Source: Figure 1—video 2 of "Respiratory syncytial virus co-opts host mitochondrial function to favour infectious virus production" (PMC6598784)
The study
The authors infect cultured human cells with RSV, an RNA virus that replicates in the cytoplasm, and use imaging and metabolic measurements to ask whether infection affects the organisation and function of host mitochondria.

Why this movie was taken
It is the live-imaging view of an infected cell, to be compared with a companion movie of mock-infected cells. A549 cells (human lung epithelial line) carry CellLight Mitochondria-RFP (red, mitochondria) and were infected with eGFP-rRSV at a multiplicity of infection of 3; this recombinant virus makes infected cells express eGFP (green). There is a single panel, 512 by 512 pixels, filmed by resonant scanning confocal microscopy with 32-times frame averaging. The caption says imaging covered 6-8 h post-infection with a frame every 10 min; the clock printed in the frames runs from 00:00:00.000 to 00:03:19.523, which does not match this, so the true time scale is uncertain. No scale bar is given.

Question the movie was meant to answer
Does the distribution of mitochondria within the cell change during this period of RSV infection, and if so, how?

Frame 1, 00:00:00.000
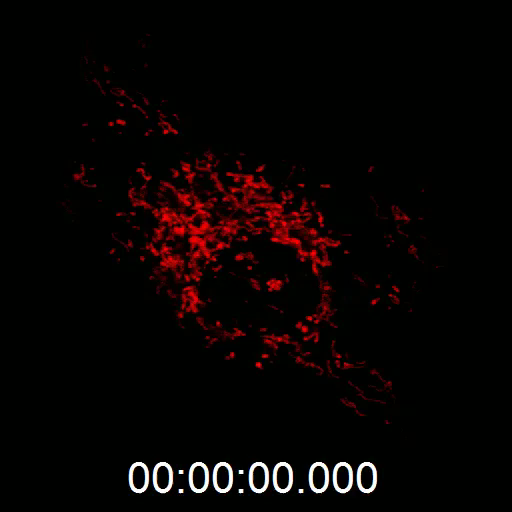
This is a human lung epithelial cell whose mitochondria are marked by the CellLight reporter. Mitochondria in such cells normally form a changing population of tubules and fragments, remodelled by fusion and fission. Kinesin carries them outward along microtubules and dynein carries them back toward the microtubule-organising centre, usually beside the nucleus, so their distribution reflects the balance between these motors and anchoring. RSV makes its RNA and proteins in the cytoplasm, and the experiment asks whether infection shifts that balance.

At the start the cell is already polarised but not collapsed. Mitochondria crowd into a dense, branched mass on one side of the nucleus, which shows as a large oval gap in the label, while only a thin, broken rim lines the opposite side. The crowded side probably holds the organising centre, though no microtubule marker confirms this. Thin tubules and short fragments still reach into the outlying cytoplasm, some perhaps in neighbouring cells, since no membrane is marked. The few mitochondria within the nuclear outline probably lie over or under the nucleus, or in folds of its envelope.

No eGFP is evident, so viral gene expression here is not yet demonstrable. The asymmetry could be early infection or ordinary A549 organisation; one frame cannot tell.

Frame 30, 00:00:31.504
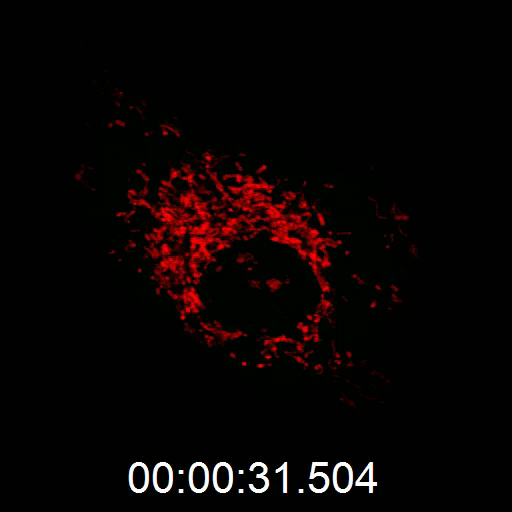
The perinuclear mitochondria hold their place and their label strengthens by about a quarter, while the outlying ones lose nearly half of theirs. Individual rods and curls around the crowded side stay recognisable with only small shifts, so most are probably tethered or tangled in the network. Such persistence suits seconds better than hours, favouring the printed clock over one frame every 10 min.

In the process extending from the thin-rimmed side of the nucleus, long tubules grow faint and broken where they lie, and short pieces and a small ring now sit near its base. Local fission or curling could produce these, but no division is resolved. The tubules fade without visibly travelling inward, so this is not yet evidence of dynein-driven retraction, even though label gained near the nucleus and lost outside it is what retraction would also give. Mitochondria over or under the nucleus dim by nearly half too while the rim along one flank sharpens, which suggests a focal shift. Bleaching alone would not brighten the perinuclear network.

The cell still shows no clear eGFP, so its infection state remains unproven.

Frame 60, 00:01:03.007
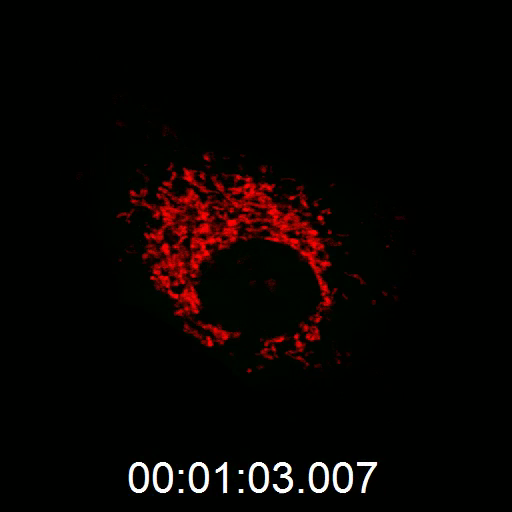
The labelled mitochondria now seem confined to a ring around the nucleus, densest on the already crowded side, but this is probably not yet a real collapse. The outlying mitochondria dim where they lie until less than a quarter of their starting label remains, and none can be followed travelling inward as dynein transport would require. Those over or under the nucleus fade on a similar schedule, to under a tenth, while the perinuclear network grows about half brighter than at the start and its gap on the crowded side fills.

One explanation covers all three: the optical section is probably rising from the flat base, where thin processes lie, toward the nuclear midplane, where mitochondria are stacked more deeply. The cell rounding up could look similar, although its dimly outlined lower flank has not drawn in. Bleaching cannot be the main cause, because it would not make one population brighter while others vanish. Within that mass the branched network persists, without obvious wholesale fragmentation.

A barely detectable haze through nucleus and cytoplasm could be eGFP, which diffuses into both, but it is too weak to establish viral expression.

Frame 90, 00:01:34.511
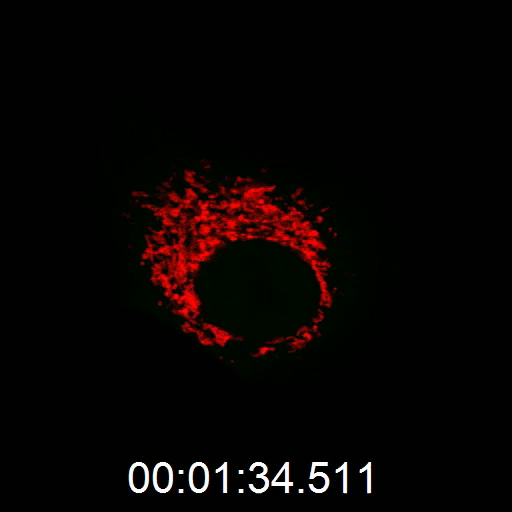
The perinuclear mitochondria still hold their network while the outermost ones keep disappearing, most abruptly in the last step of this interval, as expected if the section is still rising through the cell. The last mitochondria over or under the nucleus fade in place, leaving its outline clean and almost unchanged in size, so the plane is probably near the nuclear midplane. On the thin side, the loose outer pieces vanish and only those close to the envelope remain. This resembles gathering at the nucleus, but no outer mitochondrion can be followed inward. Dynein could cover such distances within tens of seconds, but should carry recognisable organelles. Some clumps on the crowded side look more merged, which could be overlap rather than fusion.

The haze nearly doubles in the nucleus, rises less in the cytoplasm, and outlines a straight cell border along the flank between the crowded and thin sides. Three patches inside the nucleus stay darker than the rest, probably nucleoli, so the haze has the distribution of freely diffusing eGFP. A thicker part of the cell cannot easily explain a gain inside a nuclear outline of constant size. Yet new viral expression would hardly produce it in the half-minute shown by the printed clock, so the cause and the clock cannot both be settled here.

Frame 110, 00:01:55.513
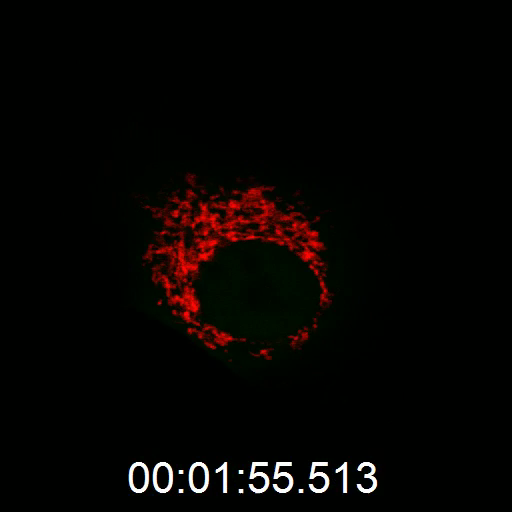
The perinuclear mitochondria are becoming sparser, not more tightly packed, which argues against active gathering at this point. Dynein-driven clustering should add organelles near the nucleus, but the crowded side opens dark gaps between its strands, its outer fringe fades, and its landmark clumps stay almost where they were. The clumps that looked merged now separate again, so overlap is the better reading. On the thin side, a streak along the envelope shrinks to isolated patches without visible fission or travel.

The nuclear outline hardly changes, as expected if the section is passing slowly through the widest part of the nucleus, above most of the mitochondria. Because perinuclear signal now dims too, bleaching may contribute more than I allowed earlier.

The diffuse haze strengthens slightly in nucleus and cytoplasm, making the straight cell border clearer. eGFP is small enough to pass through nuclear pores, so this fits weak reporter expression, but it still does not prove infection.

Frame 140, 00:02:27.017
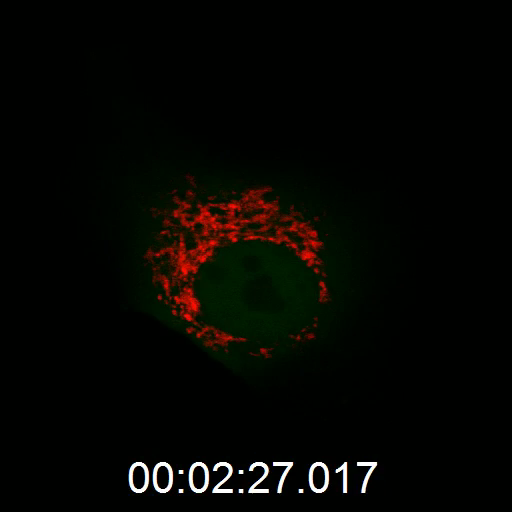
The cell now shows what looks like real eGFP reporter expression, so RSV is probably expressing its genes here. The signal more than doubles in cytoplasm and nucleus, and two rounded bodies, with a fainter third near the crowded side, stay dark in the nucleus. These are probably nucleoli, whose dense RNA and protein leave less room for freely diffusing eGFP. The two main ones keep their positions and much the same relative darkness while the nuclear outline and cell border hold still, so a change of depth cannot by itself account for so large a rise. eGFP needs many minutes to be made and mature, so a true rise favours a time scale longer than the printed clock, unless green-channel gain changed.

The mitochondria stay asymmetric around the nucleus. On the crowded side their network thins without moving inward, and on the thin side the rim breaks into smaller patches. eGFP extends beyond them and now strengthens in the outlying process as well, revealing cytoplasm almost free of labelled mitochondria in this plane. That fits perinuclear confinement, but without visible inward transport, bleaching or a slow focal shift could still contribute.

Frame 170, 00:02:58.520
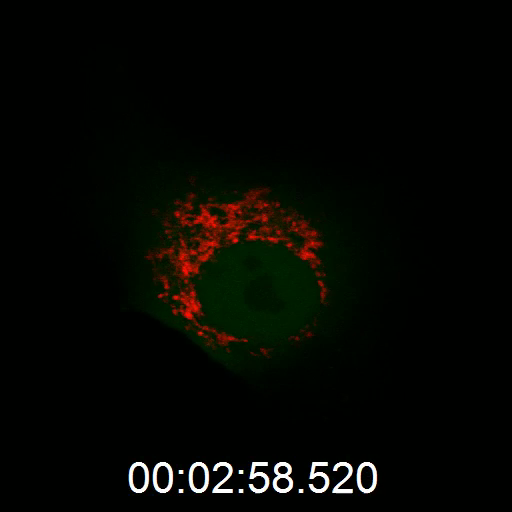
The mitochondria remain packed on one side of the nucleus, but the cell shows no further gathering. Its brightest clumps hold their places while the outer fringe and a patch of network on the crowded side dim. On the thin side, the remaining pieces fade in place, steadily and without visible travel or division. Stable anchoring within a dense network explains the held positions better than ongoing dynein-driven transport.

The nucleus helps separate biology from optics. Its outline and the two main nucleoli persist, only slightly softer, and the third, faintest dark patch near the crowded side sinks close to the level of the nucleoplasm. A small focal shift, or scattered light as the cell brightens, could do this; the nucleoli themselves need not be changing. With depth so nearly constant, a loss of perinuclear label of only about a tenth could be bleaching as easily as focus.

eGFP rises by a further fifth in nucleus and cytoplasm, and in the process in step with them. This still fits viral reporter expression, now accumulating more slowly than in the previous interval.

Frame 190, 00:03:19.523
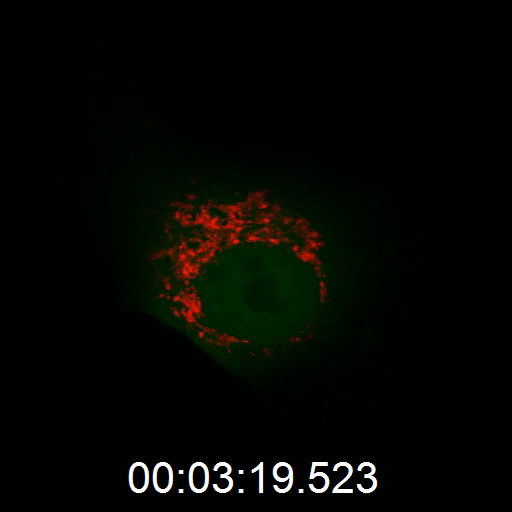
The mitochondria end the movie where they have been for some time, in an asymmetric perinuclear network that is still thinning rather than tightening. Its main clumps and the open loops between them keep their positions, as expected of anchored or entangled organelles, while the strands between them and the last pieces on the thin side dim in place. Both main nucleoli remain visible at nearly the same contrast and the nuclear outline barely changes, so the section is still within the same part of the nucleus and bleaching may account for much of this last dimming. eGFP edges up again by about a seventh in the nucleus and less in the cytoplasm, consistent with continued reporter expression.

Overall, labelled mitochondria become restricted to the perinuclear zone in this plane, which resembles the redistribution RSV might cause. However, the asymmetry preceded visible eGFP, and no inward transport was seen. Testing active clustering would need whole-cell stacks, a reliable clock and the mock-infected comparison.

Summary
Mitochondria in this lung epithelial cell are distributed by a balance of outward kinesin transport, inward dynein transport and anchoring. At 00:00:00 they form a dense network on one side of the nucleus, a thin rim on the other, and scattered tubules further out. By 00:01:03 the outlying mitochondria have lost over three quarters of their label, fading where they lie, while the perinuclear network has become about half brighter. By 00:01:34 those over or under the nucleus are gone too. From then to 00:03:19 the network thins and the thin-side rim breaks into patches, while the main clumps hold their places, as expected of anchored or entangled organelles.

A haze that fits eGFP is detectable by 00:01:03 and clear by 00:02:27 in cytoplasm and nucleus. Its nuclear level roughly quadruples after 00:01:34 while the nuclear outline, main nucleoli and cell border stay put, so depth cannot be its main cause. The mock-infected movie shows no such rise, whereas the infected, nocodazole-treated cell brightens about twofold; both fit RSV gene expression. The early mitochondrial change fits a rising focal section; later dimming may include bleaching. The movie holds only 20 distinct images, about 10.5 s apart by the clock. Persistent landmarks favour that scale and the eGFP rise a longer one, so real rates remain unknown.

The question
Partly. Labelled mitochondria go from a spread population with a perinuclear concentration (00:00:00) to an asymmetric perinuclear network, and eGFP reveals surrounding cytoplasm almost free of them by 00:02:27. Their spread about their own centre shrinks by about 30%, mostly before 00:01:55; afterwards the network thins more than it tightens. In the mock-infected field the spread changes by only about 2%: mitochondria bleach there too, but those in the long processes remain. The spread is also almost unchanged in the infected cell with nocodazole.

The comparison makes bleaching alone an unlikely cause, but the movie does not show that mitochondria moved. No net inward displacement was found from image to image, and a focal shift could explain much of the early loss. The asymmetry also preceded visible eGFP. Other work supports an RSV effect: the viral M protein alone causes perinuclear clustering in A549 cells [PMC10177070]. One cell in one plane cannot by itself attribute the change to RSV.

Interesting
1. The mitochondrial network keeps the same main clumps and some open gaps from 00:01:55 to 00:03:19, and its dense parts shift from image to image less than half as far as in the mock-infected cells. This suggests a more immobile network, assuming similar magnification and timing. The gaps could hold other organelles or, more speculatively, viral inclusion bodies. I am confident that they persist, but not of their contents. Staining for RSV N or P protein with ER and endosome markers would test this.

2. The mitochondria are already crowded on one side before eGFP is detectable. This could be ordinary polarity around the organising centre, or a viral effect that precedes visible reporter; I cannot tell which. Imaging the same cells from before infection, with a centrosome marker and dynein inhibition, would separate these.

3. eGFP fills the nucleus at least as brightly as much of the cytoplasm but is weaker in rounded bodies, probably nucleoli, which can be made out from about 00:01:34. Passive diffusion, with crowding in nucleoli, explains this well; identifying the bodies as nucleoli is fairly secure. The two main ones persist to the end, while a third fades almost into the nucleoplasm. A fibrillarin marker and photobleaching recovery of eGFP, in z-stacks, would test the explanation and show whether that fading is optical.

